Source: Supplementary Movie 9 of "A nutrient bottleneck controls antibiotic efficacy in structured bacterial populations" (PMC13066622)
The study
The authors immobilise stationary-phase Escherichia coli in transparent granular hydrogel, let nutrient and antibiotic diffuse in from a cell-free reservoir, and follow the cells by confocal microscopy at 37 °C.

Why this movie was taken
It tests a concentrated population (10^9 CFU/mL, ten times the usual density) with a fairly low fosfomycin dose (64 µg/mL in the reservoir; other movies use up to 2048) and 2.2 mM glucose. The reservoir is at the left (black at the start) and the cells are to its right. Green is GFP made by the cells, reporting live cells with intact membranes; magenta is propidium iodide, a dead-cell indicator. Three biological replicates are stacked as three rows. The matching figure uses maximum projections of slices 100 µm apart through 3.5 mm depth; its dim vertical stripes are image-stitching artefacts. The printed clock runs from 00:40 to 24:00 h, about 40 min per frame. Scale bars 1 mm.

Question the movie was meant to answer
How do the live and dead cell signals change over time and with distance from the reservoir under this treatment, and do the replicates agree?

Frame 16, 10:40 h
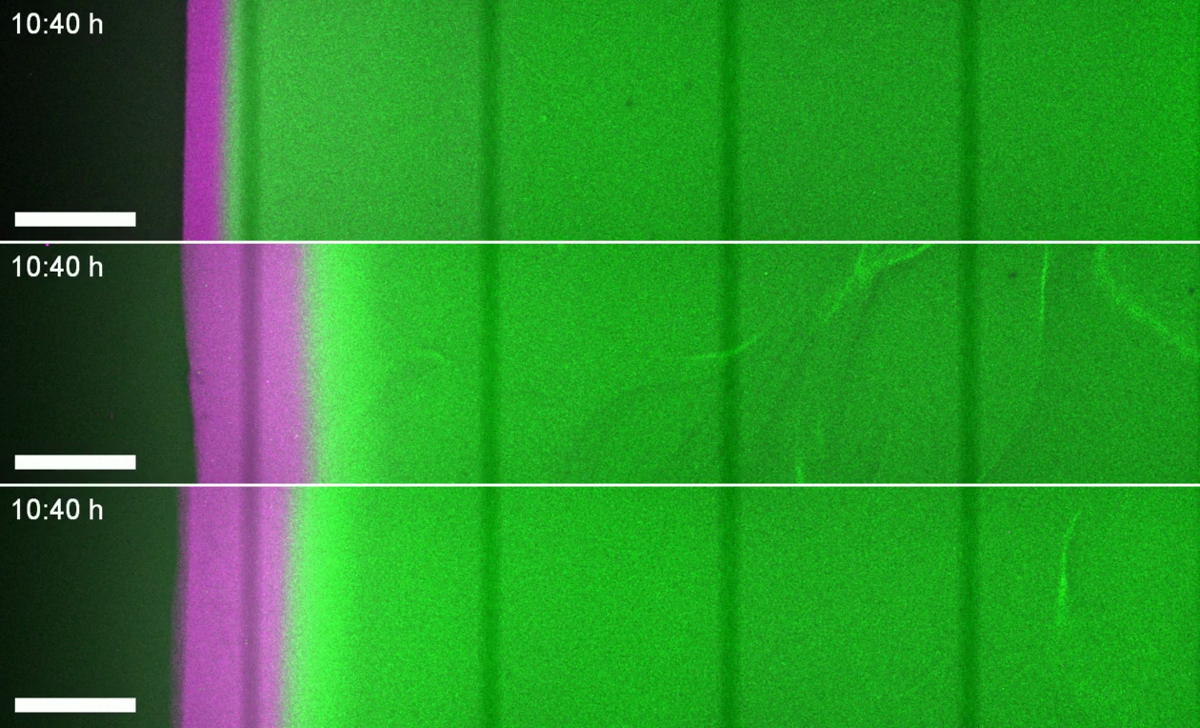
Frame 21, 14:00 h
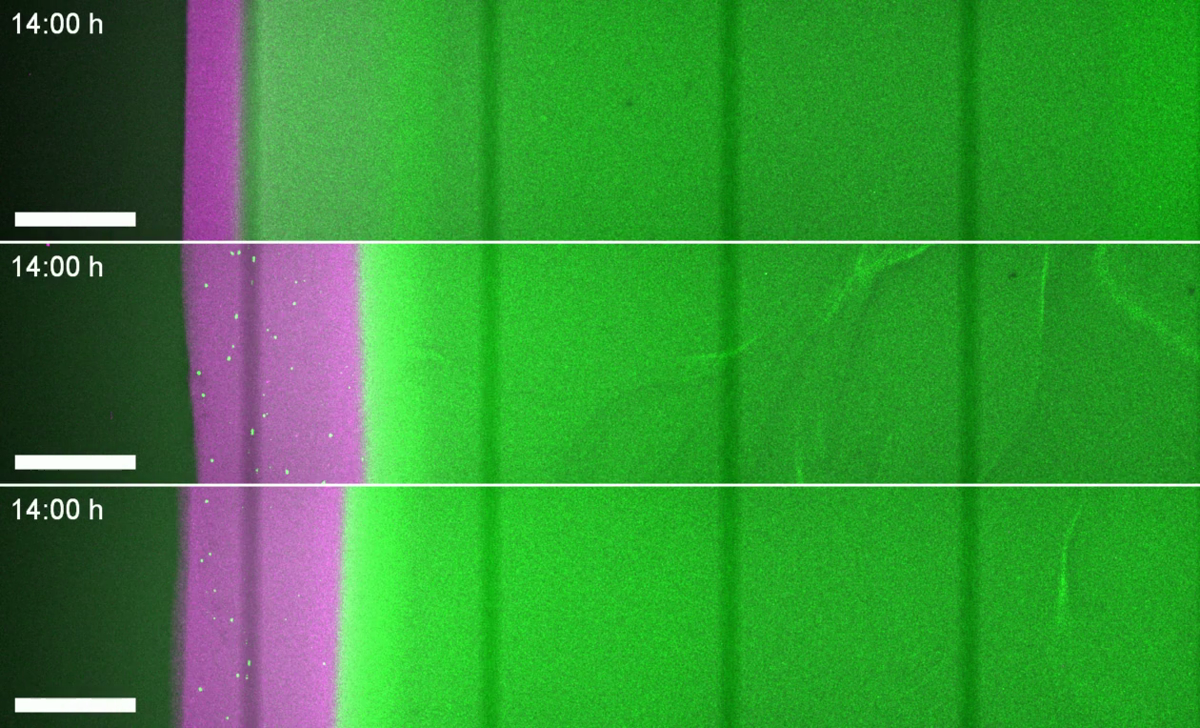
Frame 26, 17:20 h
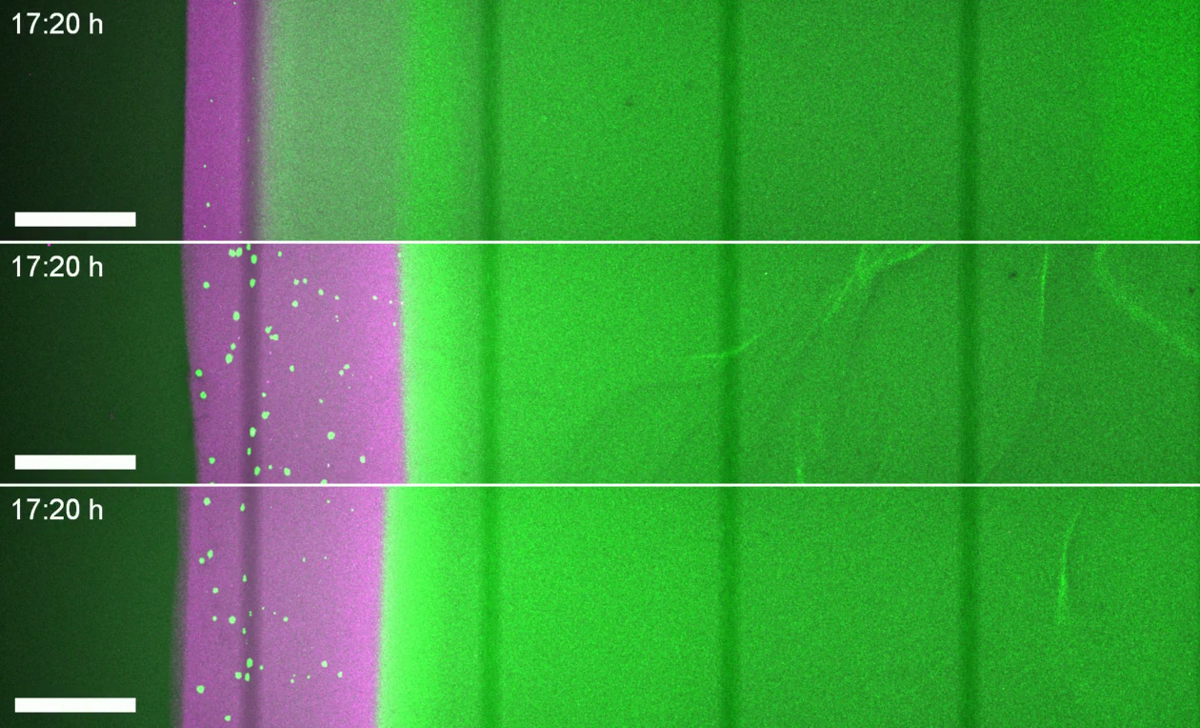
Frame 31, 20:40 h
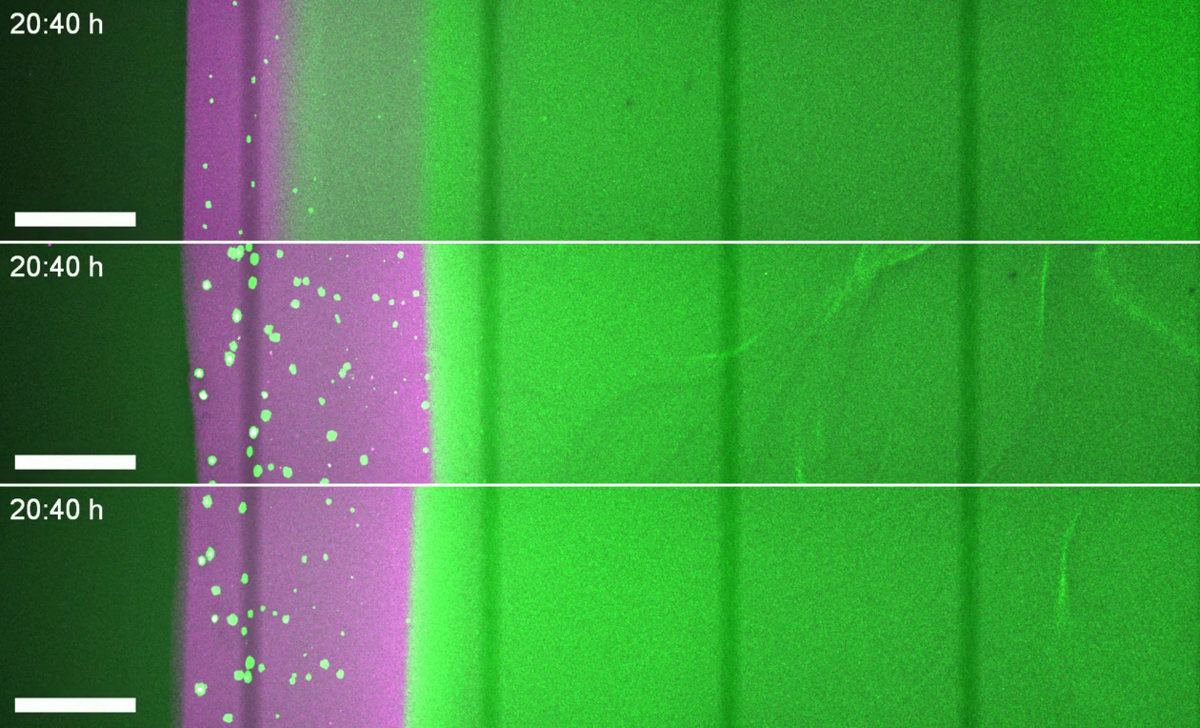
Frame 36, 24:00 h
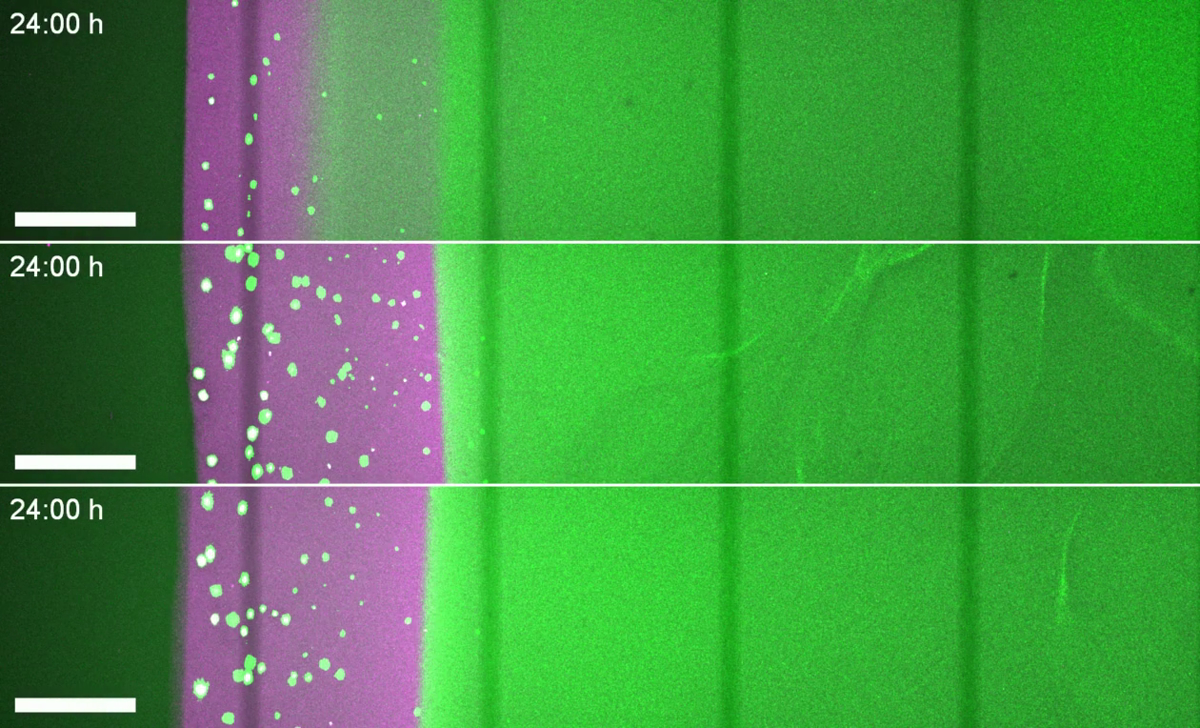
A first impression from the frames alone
A travelling crest of extra GFP precedes death. Seen: cells ahead of the front become much brighter than their starting level, then lose GFP as the front passes. The crest moves with the front and narrows after about 17:20. Inference: arriving glucose restarts protein synthesis and makes cells vulnerable to MurA inhibition, so the crest would be a visible waking stage. Alternatives are oxygen returning once consumers die (GFP maturation needs oxygen), drug-induced filamentation or swelling, and uptake of nutrients from lysed neighbours. The crest would then report oxygen or stress rather than growth.

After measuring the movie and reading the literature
Cells brighten just before the death front
As sugar and antibiotic seep into a dense bacterial population, a moving band of cells gains about a third more green signal in two of three replicates (weakly in the third) and then dies; this is real, but the paper already plots and explains such a band as growth before killing.

In two of three replicates, cells just beyond the killing zone brighten before they die; the third does so only weakly (1.13-1.15x). Each position in replicates 2 and 3 rises to 1.34-1.39 and 1.27-1.31 times its own starting green level, then loses it two to three hours later. The peak passes 1.25, 1.5, 1.75 and 1.95 mm in order between 11.3 and 17.3 h, while far cells fall to about 0.9. Static shading cannot do this. The observation stands.

One detail needs changing: only the bright core narrows. The zone above 1.25x shrinks from 0.54 to 0.43 mm and from 0.50 to 0.32 mm; the zone above 1.1x widens to 2.2 and 1.4 mm.

The cause is inferred. No movie has a growth reporter, an oxygen sensor or resolved cell length, so the refuting tests the first reader named cannot be run. Indirectly, 8 of 12 glucose-plus-drug replicates show a clear crest, one a weak one and three none clear; none of three drug-only replicates shows a travelling one. The crest is tallest at low density (S2, up to 1.84x) and thin where glucose is scarce and cells dense (S5). The paper's drug-free control brightens at the glucose interface, so dying neighbours are not required. Growth restarted by sugar, followed by lysis, is the best fit, at about 75%.

Several measurements go against it. There is no crest at 0.2 mm, where sugar arrives first. Movie S7, rich in glucose, rises only to 1.16x at most, although sampling during its fast front was sparse. The no-glucose control has a static rise to 1.20-1.32x. The paper's equations, run at this condition, give about 1.47x but put the front at 2.56 mm instead of 2.08 mm and do not give the broad shoulder. Slow GFP production could explain the first two; oxygen-limited GFP maturation could too and stays at about 12%. Leaked GFP fails because green drops sharply behind the crest. Division, elongation and mere protein synthesis cannot be separated.

The crest is already in the source paper. Fig. 3G and Movie S6 simulate it, Fig. S7 plots GFP kymographs highest just ahead of the front, and the reply to reviewers names an 'enrichment zone' of growing cells, warning that GFP is an imperfect proxy. Fig. 5C shows this very condition. Growth before lysis is known in time for beta-lactams (PMC10333910). What remains is this condition's numbers and the dim shoulder in two replicates, which has dull explanations.

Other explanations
Elongation without division: a cellular form of the same explanation, untested, about 50% likely to contribute. Swelling alone would dilute GFP.
Oxygen-limited GFP maturation: for, dense cells, and no crest next to the reservoir or clear crest in S7, where fast glucose use might deplete oxygen; against, S2 at tenfold lower density has a stronger crest than this movie, and drug-free glucose raises GFP without deaths. About 12% as main cause; may modulate amplitude. Not testable here.
Nutrients from lysed neighbours: not needed for a rise (Fig. S8) but could feed the shoulder; about 5% as main cause, untested.
Free GFP leaking from dead cells: green behind the front is about 110-125 against 240-250 at the crest with a sharp step, and a leaked dye cannot exceed its source; rejected for the crest (inference).
Display, stitching or focus: the crest crosses fixed positions in sequence after local normalisation, while far regions fall to about 0.9x; rejected for replicates 2 and 3. Focus was not tested separately.
Replicate 1's weak crest: probably projection over depths where the front has and has not passed; unprojected slices are unavailable, so untested.

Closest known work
PMC13066622 (source, opened): same crest, plotted, modelled and explained as growth before death. Left over as new: only the numbers for Movie 9's condition and the broad dim shoulder.
PMC10333910 (Kim et al. 2023, passages opened): beta-lactam-treated E. coli elongate before lysis, so biomass rises then falls; same sequence in time, different drug, no spatial front.
PMC9093743 (passages opened): nutrient gradients and tetracycline response in colonies; the passages read report no pre-death GFP crest.
No other relevant spatial crest appeared in four searches, which match titles and abstracts only.

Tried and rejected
Half-maximum widths depended on the baseline (narrowing in a check, widening), so fixed thresholds on locally normalised signal were used. Higher PI behind a taller crest (red peaks about 190 to 215) was not used as evidence of more DNA, because PI supply and green-to-red overlap also vary. S7 was first read as a clean absence; seven sampled times are too few, so it is now inconclusive. First script failed on an import.

